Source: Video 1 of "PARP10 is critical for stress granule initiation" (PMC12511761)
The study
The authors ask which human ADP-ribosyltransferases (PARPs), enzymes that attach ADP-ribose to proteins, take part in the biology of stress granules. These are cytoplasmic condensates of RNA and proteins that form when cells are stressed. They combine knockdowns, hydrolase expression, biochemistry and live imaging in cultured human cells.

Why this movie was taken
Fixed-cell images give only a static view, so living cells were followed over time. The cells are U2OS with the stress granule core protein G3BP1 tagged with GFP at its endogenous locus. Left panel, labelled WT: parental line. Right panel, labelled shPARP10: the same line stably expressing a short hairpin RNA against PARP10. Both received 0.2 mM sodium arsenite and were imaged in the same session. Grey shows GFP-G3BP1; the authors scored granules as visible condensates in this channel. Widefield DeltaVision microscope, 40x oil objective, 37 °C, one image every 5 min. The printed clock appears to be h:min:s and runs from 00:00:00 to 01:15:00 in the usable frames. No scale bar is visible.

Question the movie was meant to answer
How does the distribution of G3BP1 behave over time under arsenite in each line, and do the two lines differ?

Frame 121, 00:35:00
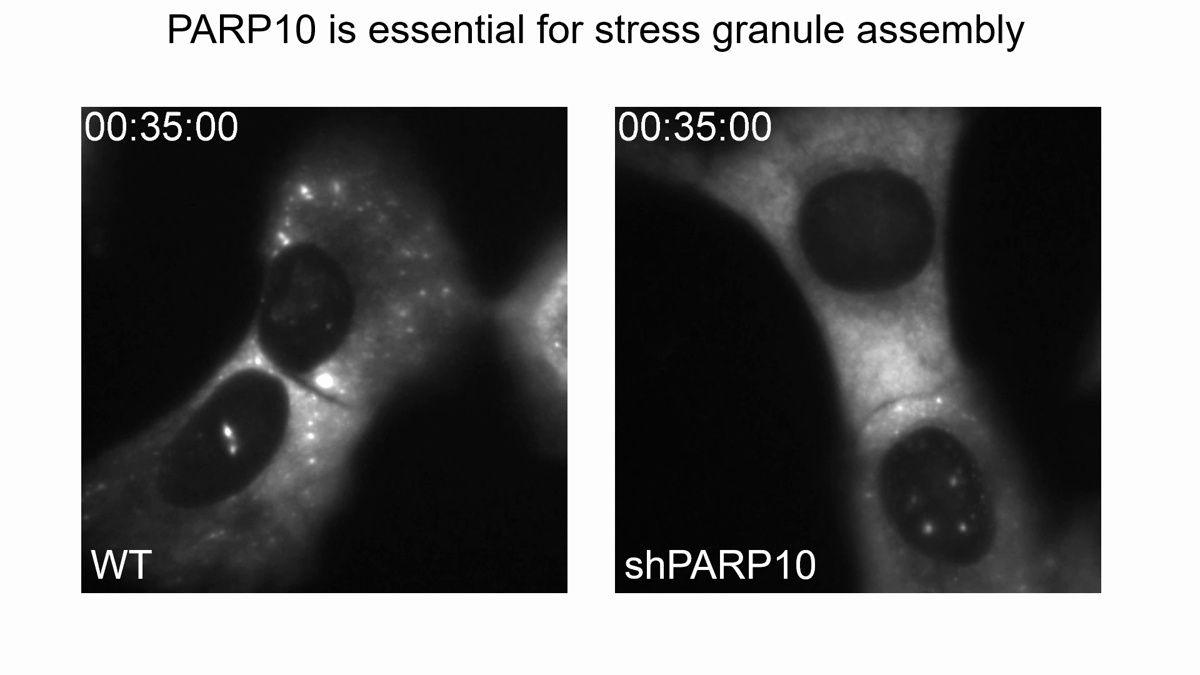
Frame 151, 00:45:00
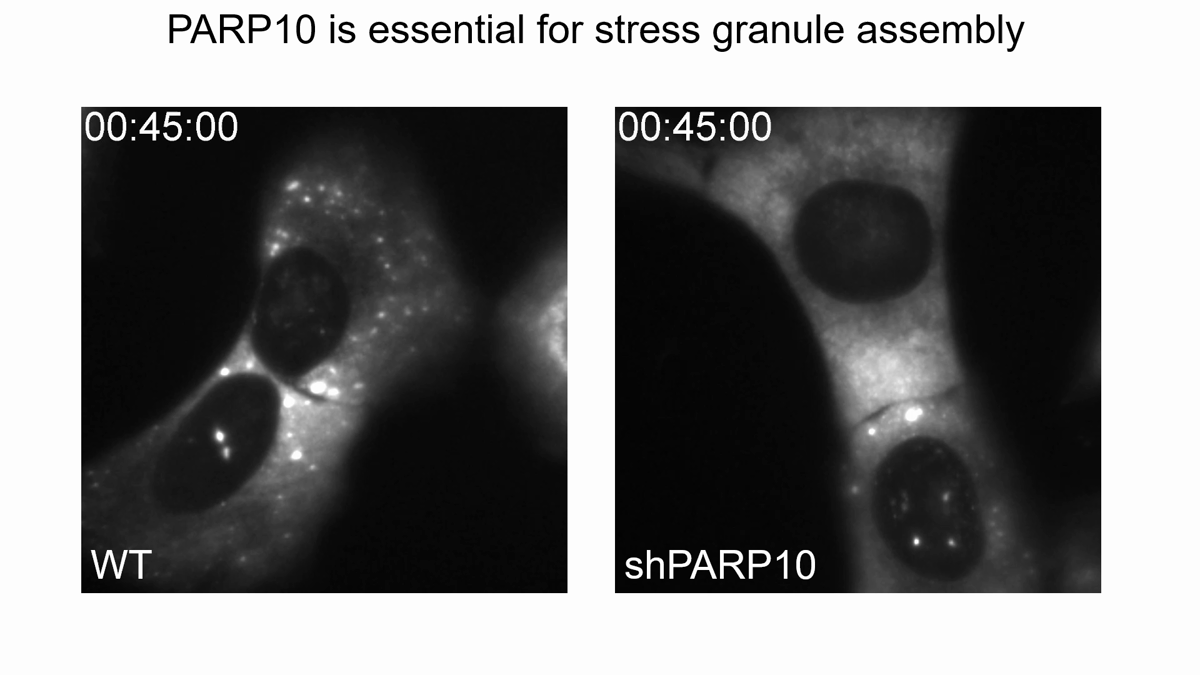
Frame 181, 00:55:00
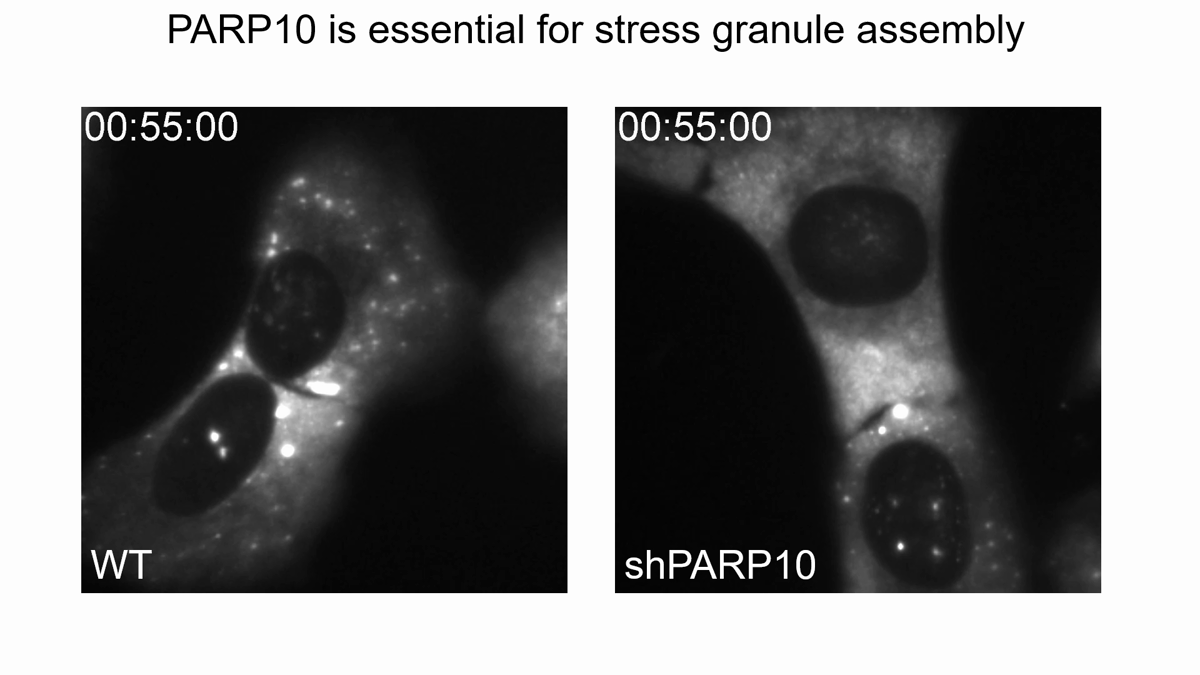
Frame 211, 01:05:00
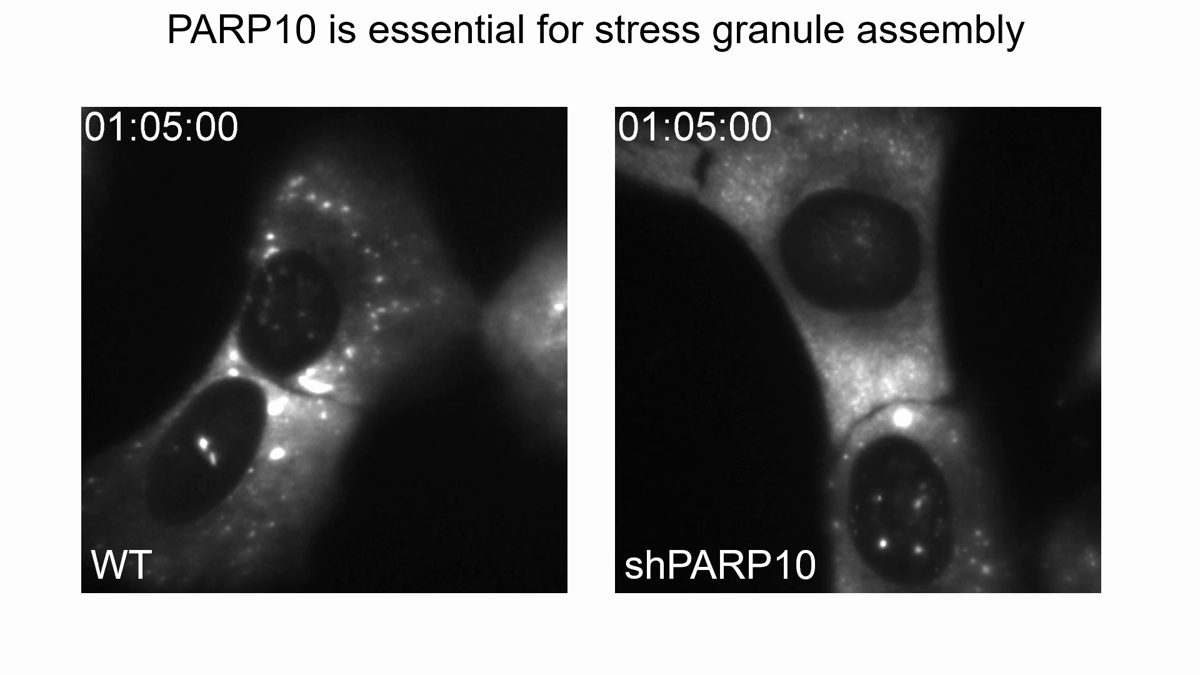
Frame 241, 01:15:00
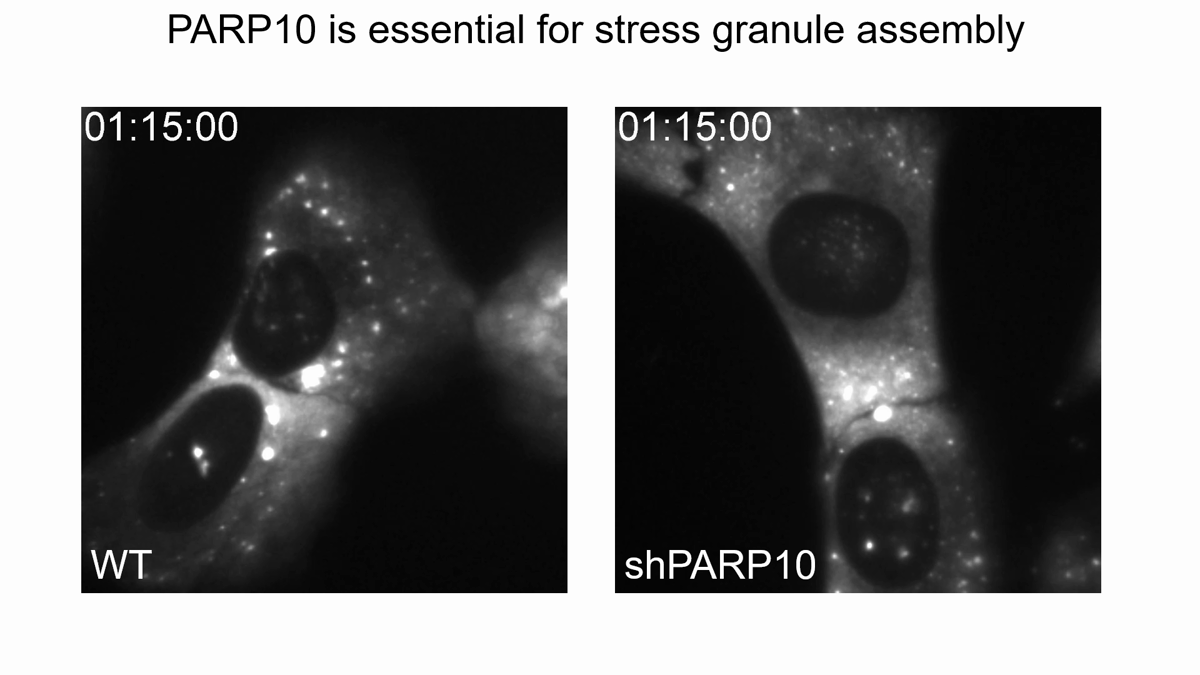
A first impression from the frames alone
Many fine specks appear over the nucleus of the late cell about 20 min before its cytoplasmic granules. Seen: the upper shPARP10 nucleus is smooth at first, gains faint specks from 40 min and holds many by 60 min, while distinct cytoplasmic specks appear only at 60-65 min. They are smaller and more numerous than the few strong foci of the lower nuclei, so they look like a different class. Inference: they could be a nuclear G3BP1 response uncoupled from cytoplasmic condensation, or the first small clusters in the thin cytoplasm above or below the nucleus, where low background makes them easier to see. The second reading would mean that cytoplasmic onset is scored too late in thick, bright cells.

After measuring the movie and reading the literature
Specks over nucleus: earlier onset not established
In one slow-responding cell, fine G3BP1 specks are seen over the dark nucleus before obvious granules in the bright cytoplasm, but specks this faint would mostly be missed in that cytoplasm and the image sharpened during the movie, so neither which came first nor whether the specks lie inside the nucleus can be decided.

Stress granules begin as small G3BP1 clusters that grow and fuse. The first reader saw fine specks over the nucleus of the slow upper shPARP10 cell about 20 min before clear cytoplasmic granules, and proposed either a nuclear response or early granules in thin cytoplasm over the nucleus that are easier to see.

Two tests limit any answer. Location cannot be tested, since there is one focal plane. Order was tested at equal sharpness and did not resolve: the nuclear outline narrows from 10.7 to 8.1 px during the movie, and when all frames are blurred to a common width, both the nuclear and the cytoplasmic rise near 40 min mostly vanish. I had first read the raw frames as simultaneous onset; that is withdrawn.

What is seen: in this one cell specks increase from 0-2 (0-20 min) to 29 at 75 min in raw frames, and to 10 at matched blur, so the build-up is real. A dense cloud occurs in 1 of 4 nuclei; the upper WT nucleus instead has a few stable foci, faint from 5-10 min.

The apparent lead depends on how it is scored. With a threshold per compartment, the nucleus leads; with the cytoplasmic threshold for both, the nucleus starts at 55 min, after the cytoplasm at 40. Real specks pasted into this cell's upper cytoplasm are detected only 9-13% of the time, against 76-87% at three times the brightness. So bright cytoplasm hides specks this faint.

Evidence against my reading: at matched blur the nucleus still exceeds its early range somewhat earlier (55 min) than the cytoplasm (70 min); weak hints of the same order appear in two other cells, where baselines are poor; specks avoid the nuclear rim. Frame-to-frame rearrangement suggests they are not fixed in the nucleus, but signal is too weak to be decisive.

I favour early granules over or under the nucleus (about 60%, inferred), with true nuclear specks at about 20% and focus or shape change as the main cause at about 18%.

The paper shows these cells in Fig. 2I, and fixed WT cells with specks over nuclei in Fig. 2F, without comment. Small-first assembly is known. What remains is a one-cell caution about scoring visible condensates in bright cytoplasm; whether it affects the WT versus shPARP10 comparison in Fig. 2H is untested. A confocal z-stack with a nuclear envelope marker would settle location.

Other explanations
(1) Specks truly inside the nucleus, about 20%. For: sharp nuclear outline in the same frame, rim avoided, possible lead in the late cell and weak hints of the same order in two other cells, and stable strong foci in this line at 0 min. Against: visibility bias can give the same order; size near that of cytoplasmic granules; specks rearrange (best rigid NCC .52-.65 from 40 min, flipped null .17-.27, lower WT foci .94-.98), though the signal ceiling is only .40-.49 to 50 min and .70-.85 later, and speck matching is near chance (4-7 matched, null 2-5). (2) Focus drift or flattening exposes pre-existing specks, about 18% as the main cause and probably a large part of the apparent 35-50 min onset. For: rim narrows mostly then; matched blur removes most of the early rise. Against: 10 specks remain at 75 min at matched blur against 0-2 at 0-20 min. (3) Noise, compression or display scaling, about 2%: early same-detector counts 0-2, steady inner rim.

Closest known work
Nearest opened: PMC3216988, small G3BP-labelled granules form first and then coalesce near the nucleus; same small-first course, no nuclear overlap or visibility test. PMC3132543 (review, opened): small foci fuse and move to the perinuclear region. PMC12511761 (source, opened): same cells, delayed SGs reported, specks shown but not described. PMC10592835 (preprint, opened by keyword): same assay, no mention found. PMC11998503 (opened by keyword): G3BP1 enters the nucleus in alphaherpesvirus infection, cytoplasmic only in mock; virus-driven, differs from arsenite. Left as new: only a one-cell measure that faint specks are under-detected in bright cytoplasm. PMC13361221 was not opened.

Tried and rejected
Withdrawn after re-check: simultaneous onset at 40-45 min (lost at matched blur) and no nuclear lead in the lower cell (uncalibrated threshold; baseline contaminated). Rigid tracking as an inside/outside test: near chance. First outlines leaked, redone. First rim measure nan, redone; the WT part of a check failed and was redone. Injection threshold pooled with the bright neck was too strict (5-9% detected), replaced with an upper-cytoplasm null and gain controls. Focus as sole cause: late specks survive blur.

